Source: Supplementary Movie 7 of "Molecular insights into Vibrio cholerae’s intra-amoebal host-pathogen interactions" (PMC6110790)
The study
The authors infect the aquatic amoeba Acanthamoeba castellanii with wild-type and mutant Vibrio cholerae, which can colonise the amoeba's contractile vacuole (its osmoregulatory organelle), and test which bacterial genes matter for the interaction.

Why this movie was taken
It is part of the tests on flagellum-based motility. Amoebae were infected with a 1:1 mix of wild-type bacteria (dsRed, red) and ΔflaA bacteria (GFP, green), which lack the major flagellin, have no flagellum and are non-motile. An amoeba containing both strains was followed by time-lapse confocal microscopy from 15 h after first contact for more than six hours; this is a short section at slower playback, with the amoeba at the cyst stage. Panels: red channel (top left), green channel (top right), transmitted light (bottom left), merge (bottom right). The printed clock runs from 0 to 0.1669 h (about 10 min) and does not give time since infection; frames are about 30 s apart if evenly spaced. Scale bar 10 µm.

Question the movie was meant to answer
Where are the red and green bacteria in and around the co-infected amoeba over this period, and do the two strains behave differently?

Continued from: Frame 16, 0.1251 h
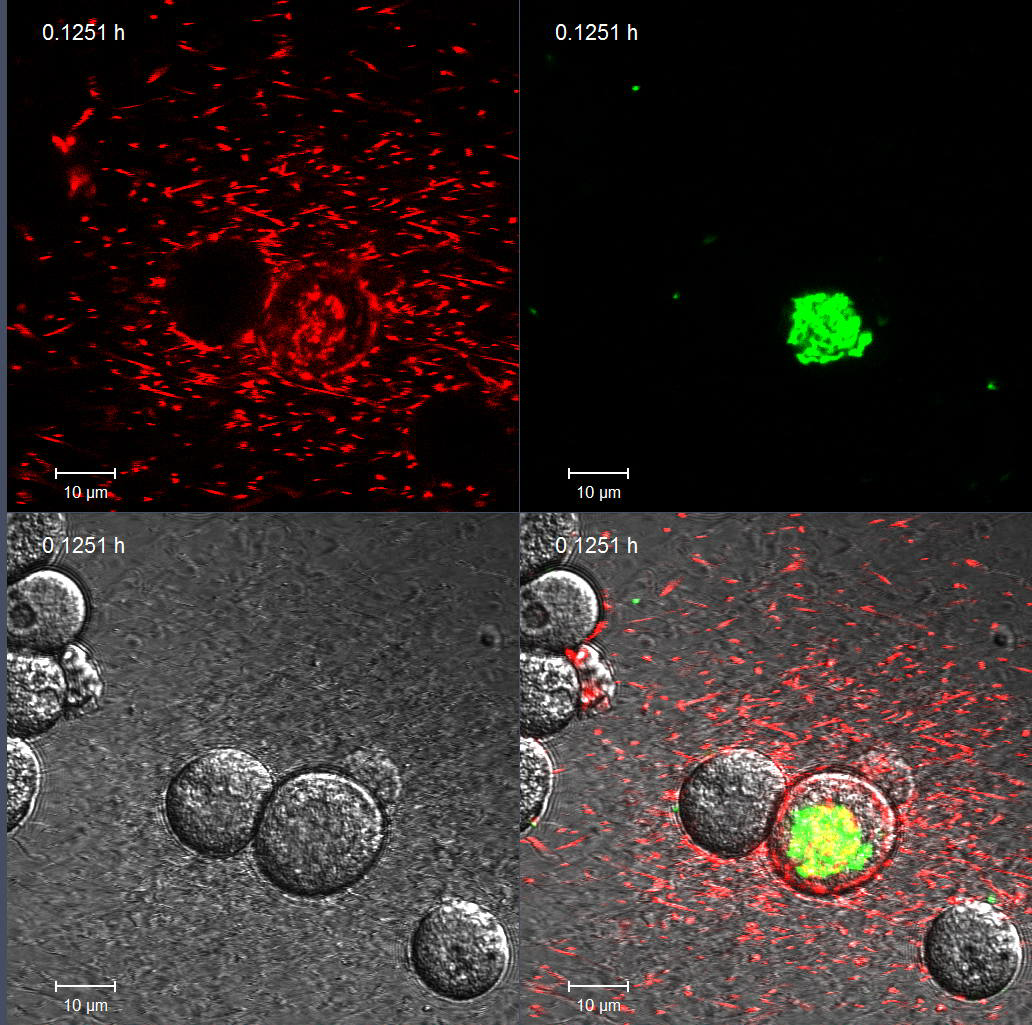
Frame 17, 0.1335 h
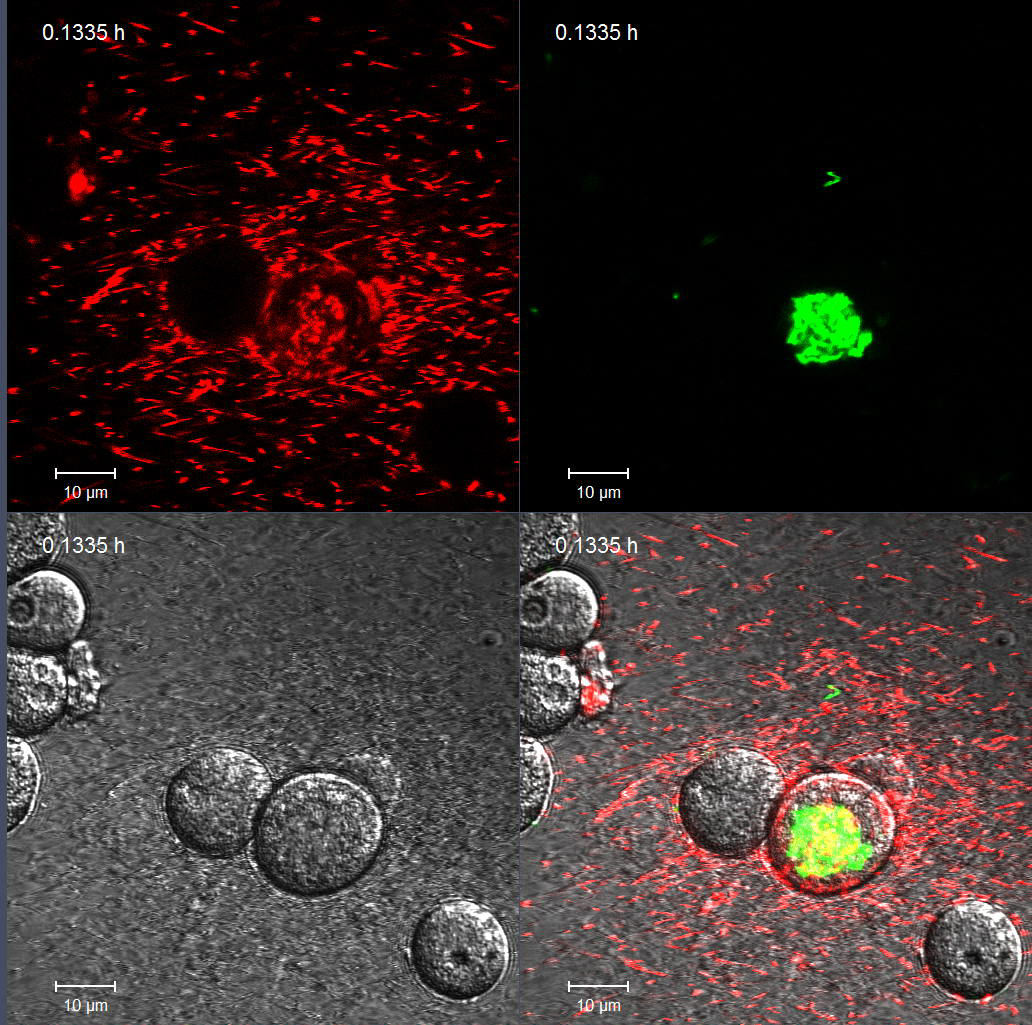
The wild-type swarm reaches its densest so far around the paired amoebae, with swimmers now closely lining the larger neighbour and packing beside the small one. Within 5 µm of the pair swimmers are several times denser than in the far medium. A dense patch forms where the small neighbour meets the host, probably swimmers caught in that crevice, though attraction to something leaking there or local release is possible. The small neighbour is hard to make out through the crowd in transmitted light, but the medium is equally grainy, so its own state cannot be judged. The larger neighbour's interior stays dark.

Inside the host, the lower right arc of wild type breaks up while the arc along the larger neighbour persists; the central ΔflaA mass holds its shape.

A free ΔflaA cell newly appears above the host as a chevron. Because this strain lacks a flagellum, drift, tumbling or jostling by swimmers during the scan must give this shape, so a chevron does not mark a swimmer. Two other ΔflaA cells leave the section.

The active amoeba's lobe narrows; the wild-type clump inside it becomes larger and brighter, while those at its base disappear.

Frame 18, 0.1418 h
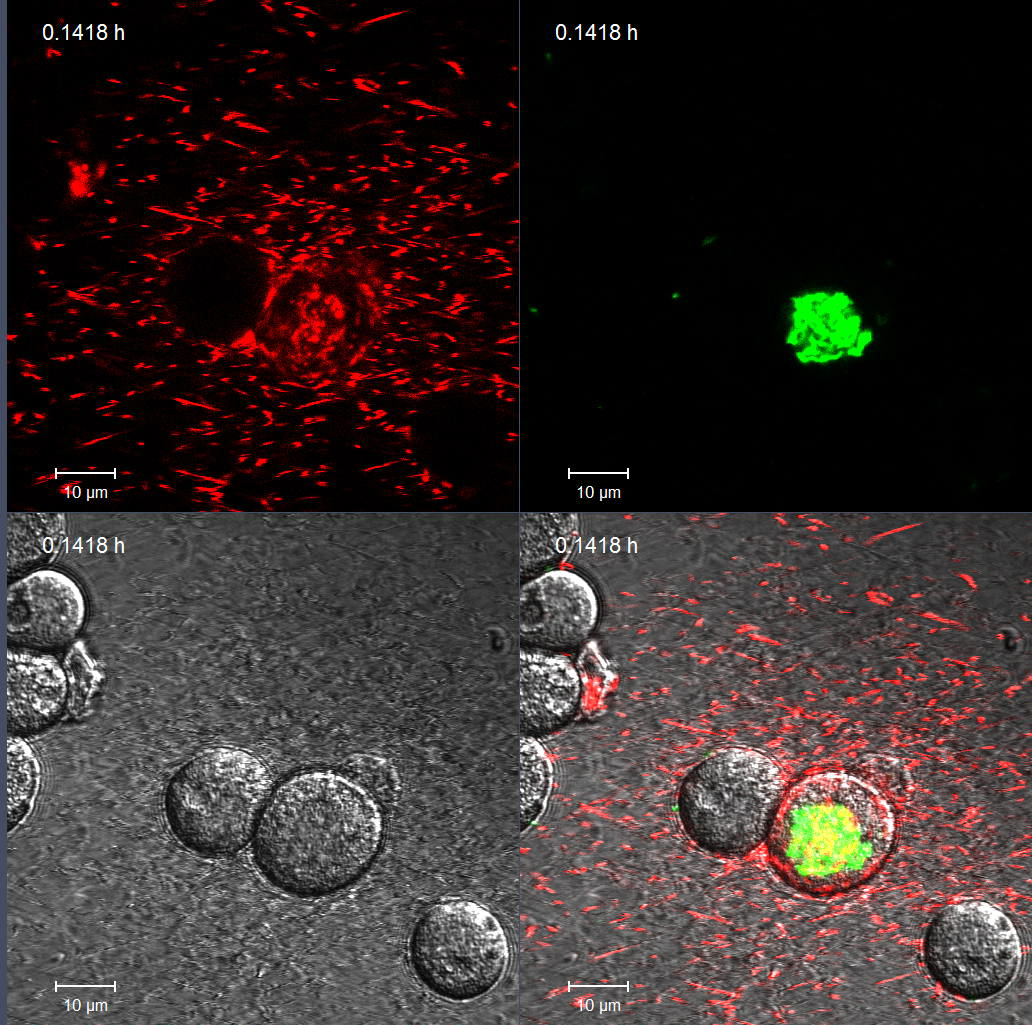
The wild-type swarm has stopped tightening and begins to loosen. The dense patch beside the small neighbour thins, fewer swimmers line the larger neighbour's outer edge, and spaces open below the pair. A short-lived attractant pulse that is now fading would explain this, as would swimmers simply moving on.

Wild-type bacteria instead pack into a compact wedge in the lower crevice between the host and the larger neighbour, where a cluster formed and dispersed before. Swimmers are probably being caught there repeatedly; local escape from the host could also do this, but no ΔflaA cells are seen in the wedge.

Inside the host, the wild-type arc beside the small neighbour weakens, the one along the larger neighbour persists, and the ΔflaA mass is unchanged. Outside, the chevron-shaped ΔflaA cell is gone, while the two on the larger neighbour stay put, probably attached.

The active amoeba's lobe extends a pointed tip again, and its wild-type clump splits into smaller lumps.

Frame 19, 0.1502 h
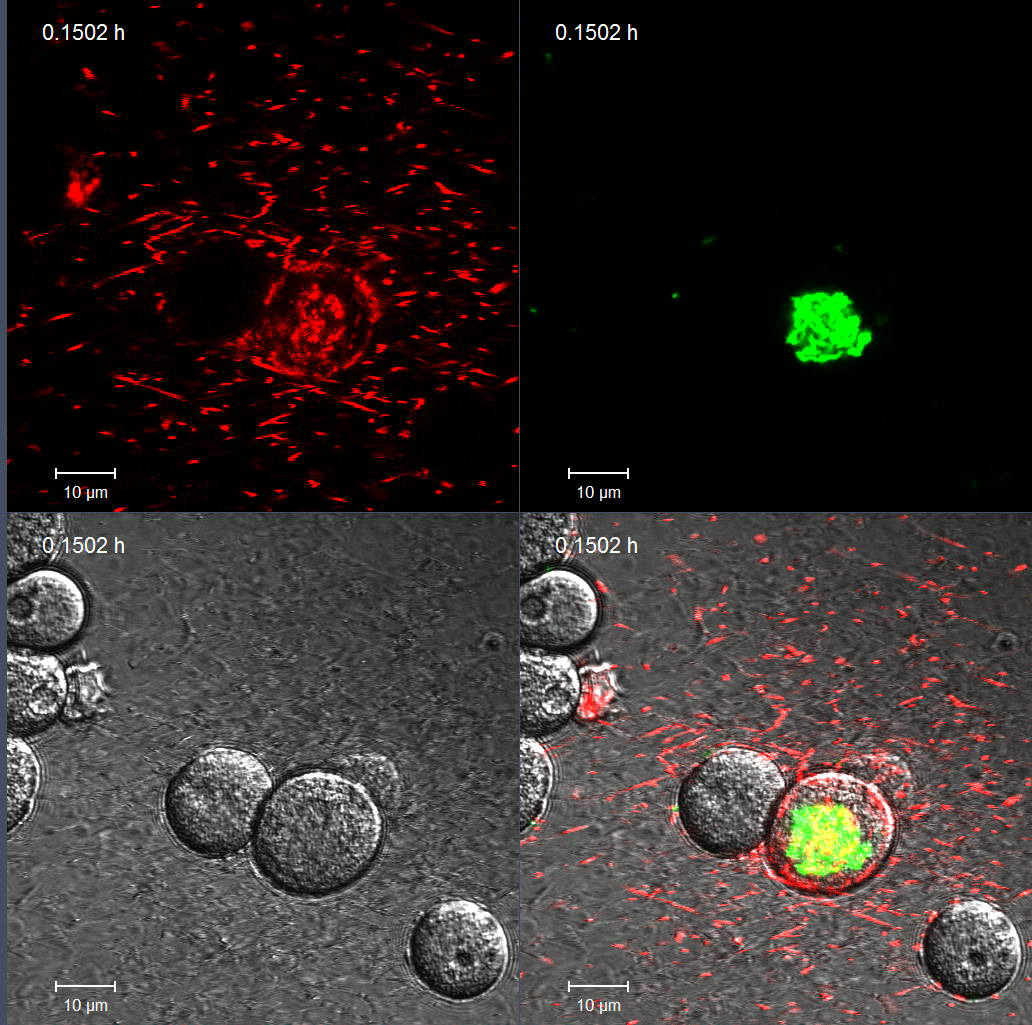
The wild-type swarm is now clearly thinning, with wider spaces between swimmers both above and below the pair. Several leave long bent or hooked tracks above the larger neighbour, some following its curved upper edge. These probably record cells turning or gliding along its surface during the scan, though several cells in a row could look similar. The neighbour's interior stays dark.

The compact wedge in the lower crevice has dispersed to a faint haze within 30 seconds, so trapping there is again brief. At the same time, the host's wild-type ring rebuilds along its lower edge and beside the small neighbour. This resembles earlier reshuffling and does not show that bacteria crossed between the two spaces. The ΔflaA mass is unchanged, and the mutants on the larger neighbour stay attached; one faint newcomer above the host probably drifted in.

The active amoeba's lobe draws in its tip and ruffles again, with wild type still concentrated at its base.

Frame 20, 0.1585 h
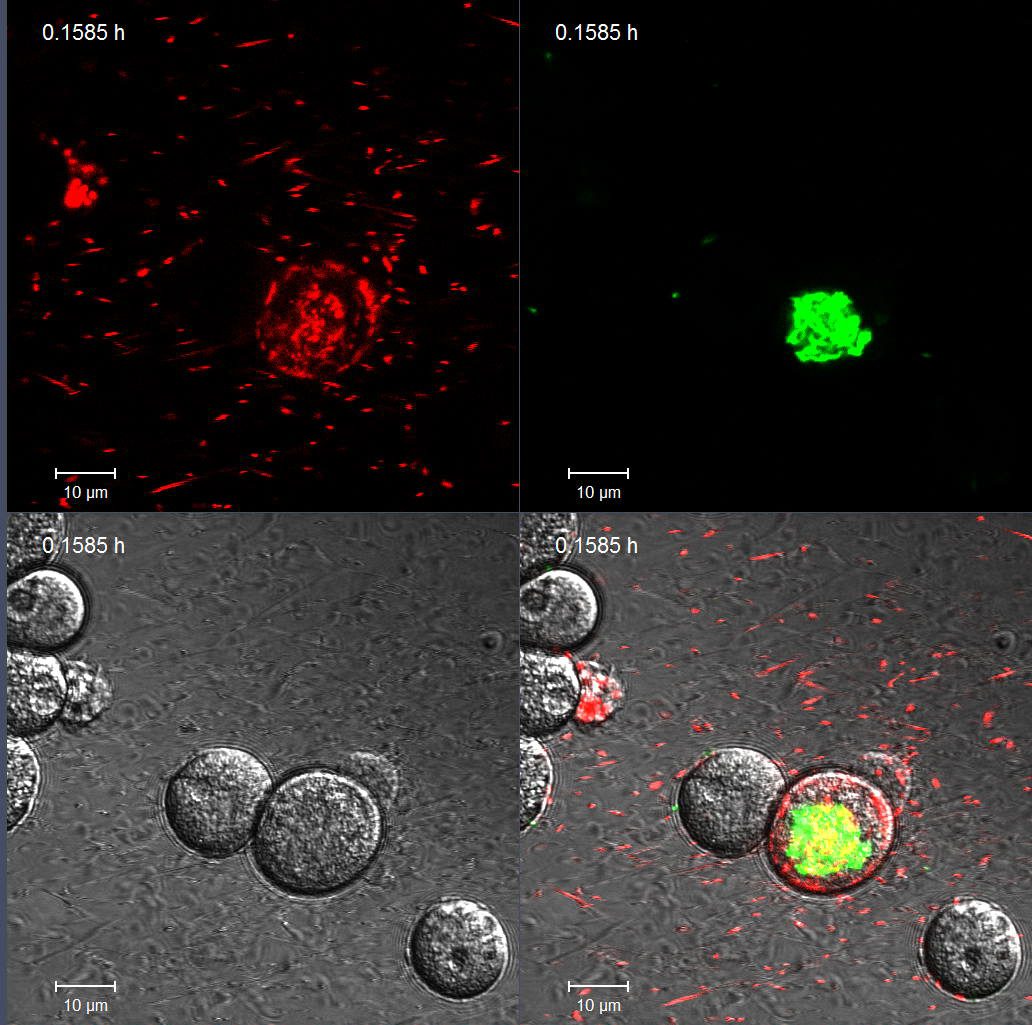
The wild-type swarm is dispersing quickly: roughly half of the free swimmers have left the section in 30 seconds, and the larger neighbour has lost its lining of cells. Transmitted light also shows fewer rods and the host's dsRed stays bright, so bacteria have left rather than faded. Such a rapid rise and fall fits a passing swarm, a brief attractant pulse or a single burst of release better than sustained release from an amoeba, though the cause remains unseen. A few swimmers still gather beside the small neighbour, whose outline persists.

The host keeps its wild-type ring while the outside empties, which supports a confined population rather than swimmers collecting on its outer surface. The lower arc is patchier, within earlier reshuffling, and the ΔflaA mass is unchanged.

The active amoeba's lobe rounds up, and its wild-type signal resolves into bright, rounded lumps, strengthening the idea of bacteria packed in vacuoles. The area of these lumps grows by nearly half in 30 seconds while the swimmers around them thin, so overlying swimmers cannot account for it. The amoeba may have fed on the swarm, or loaded vacuoles may have moved into the section. A short trail of signal runs along the adjoining rounded cell.

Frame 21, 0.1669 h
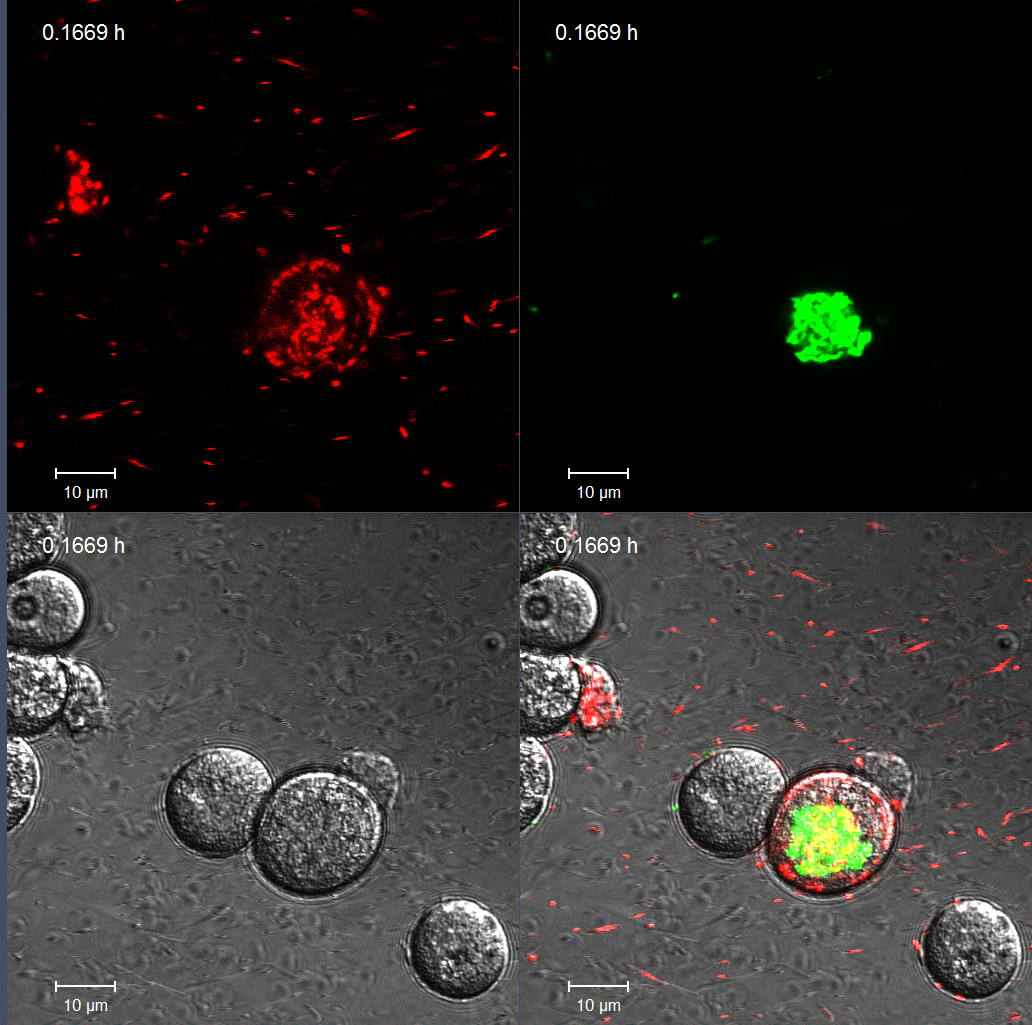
The wild-type swarm keeps draining away, most completely below the pair, and the remaining swimmers lie mainly above the host and on the small neighbour's side. They are now spread almost evenly again instead of crowding the pair. With fewer swimmers in the light path, the small neighbour shows a clear, continuous outline and a dark interior, so it has not visibly broken down.

Inside the host, the wild-type ring persists but shifts again, with clumps gathering along the edge near the lower crevice and an arc strengthening on the upper side. The ring is about as bright as ten minutes ago and the host is still about 20 µm across, so the surge did not visibly empty it. The ΔflaA mass and its embedded wild-type pattern are largely unchanged. Over these 10 minutes, wild type repeatedly rearranges at the periphery while ΔflaA stays packed centrally. Vacuole rupture hours earlier (Supplementary Movie 6) let the wild type into the host; flagellar motility probably explains why it spread to the edge and keeps moving there, while ΔflaA stayed.

Outside, the ΔflaA cells on the larger neighbour remain attached. The active amoeba's lobe spreads slightly along the adjoining rounded cell and holds many separate wild-type lumps, about four times the wild-type area seen when the surge began, consistent with bacteria in vacuoles and perhaps with feeding on the swarm.

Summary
*Acanthamoeba* rounds up and encysts under stress, and *V. cholerae* living in its contractile vacuole must then move, or stay put, in whatever spaces remain. Throughout the ten minutes, the rounded host held two bacterial populations. ΔflaA cells formed a fixed central mass about 14 by 12 µm, with stationary wild type mixed into it. Other wild-type cells formed a ring just inside the host's edge that rearranged between frames: broken at 0.0000 h, nearly continuous at 0.0751 h, patchy again later. An earlier section of the same recording (Supplementary Movie 6) shows the shared vacuole rupturing about 2.5 h before and releasing mainly wild type, so the mass is probably the vacuole's remains and the ring probably lies in the outer cytoplasm.

Outside, free wild-type cells in the section rose from about 25 at 0.0751 h to about 150 at 0.1001 h and more than 300 by 0.1251 h, far too fast for growth. They became several times denser near the paired amoebae, crowded the separate round amoeba too, peaked at 0.1335 h and fell to about 90 by 0.1669 h. Free ΔflaA cells stayed few. A nearby active amoeba kept reshaping its lobe, and the wild-type signal inside grew about fourfold from 0.0751 to 0.1669 h as rounded lumps, probably loaded vacuoles.

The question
The strains clearly differ: ΔflaA stays in one unmoving central mass, while wild type also occupies a shifting peripheral ring (compare 0.0000, 0.0751 and 0.1669 h). Outside, mobile wild type dominates, and the few ΔflaA cells drift through or sit on the larger neighbour (0.1168 and 0.1418 h).

This supports a role for flagellar motility once the vacuole has opened, but it is one host, and the ring was already present at the start. A review of other work also links motility to survival of *V. cholerae* in this amoeba (PMC6985070). The authors label this section as cyst lysis and spread. The filmed host does not visibly lyse: its size, ring and central mass are much the same at the end. A cyst that burst outside the view or plane could have supplied the swarm; a small leak from this host is not excluded. Single swimmers cannot be tracked at 30-second spacing.

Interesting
1. A wild-type swarm rises and falls within about five minutes and concentrates around rounded amoebae. Lysis of an unseen cyst, a short attractant pulse or trapping along cell surfaces could cause it. The surge and its crowding are certain, the cause is not; the few free ΔflaA cells argue only weakly against bulk flow. Wider, faster, three-dimensional imaging with a motile, chemotaxis-deficient strain (such as a *cheY* mutant) and tracer beads would separate these.

2. Wild type in the central mass stays fixed although ring cells move. Bleed-through is unlikely, since isolated bright ΔflaA cells give almost no dsRed signal and dsRed in the mass is strongest where GFP is weaker. Jamming or a matrix may hold flagellated cells there; photobleaching and matrix-deficient strains would test this.

3. The active amoeba's lobe gains wild-type lumps as the swarm passes, and the signal keeps growing while swimmers thin (0.1502 to 0.1669 h). It may be feeding on the swarm and packing bacteria into vacuoles; alternatively, vacuoles already loaded may move into the section. Membrane and endosomal markers with three-dimensional imaging would settle it.

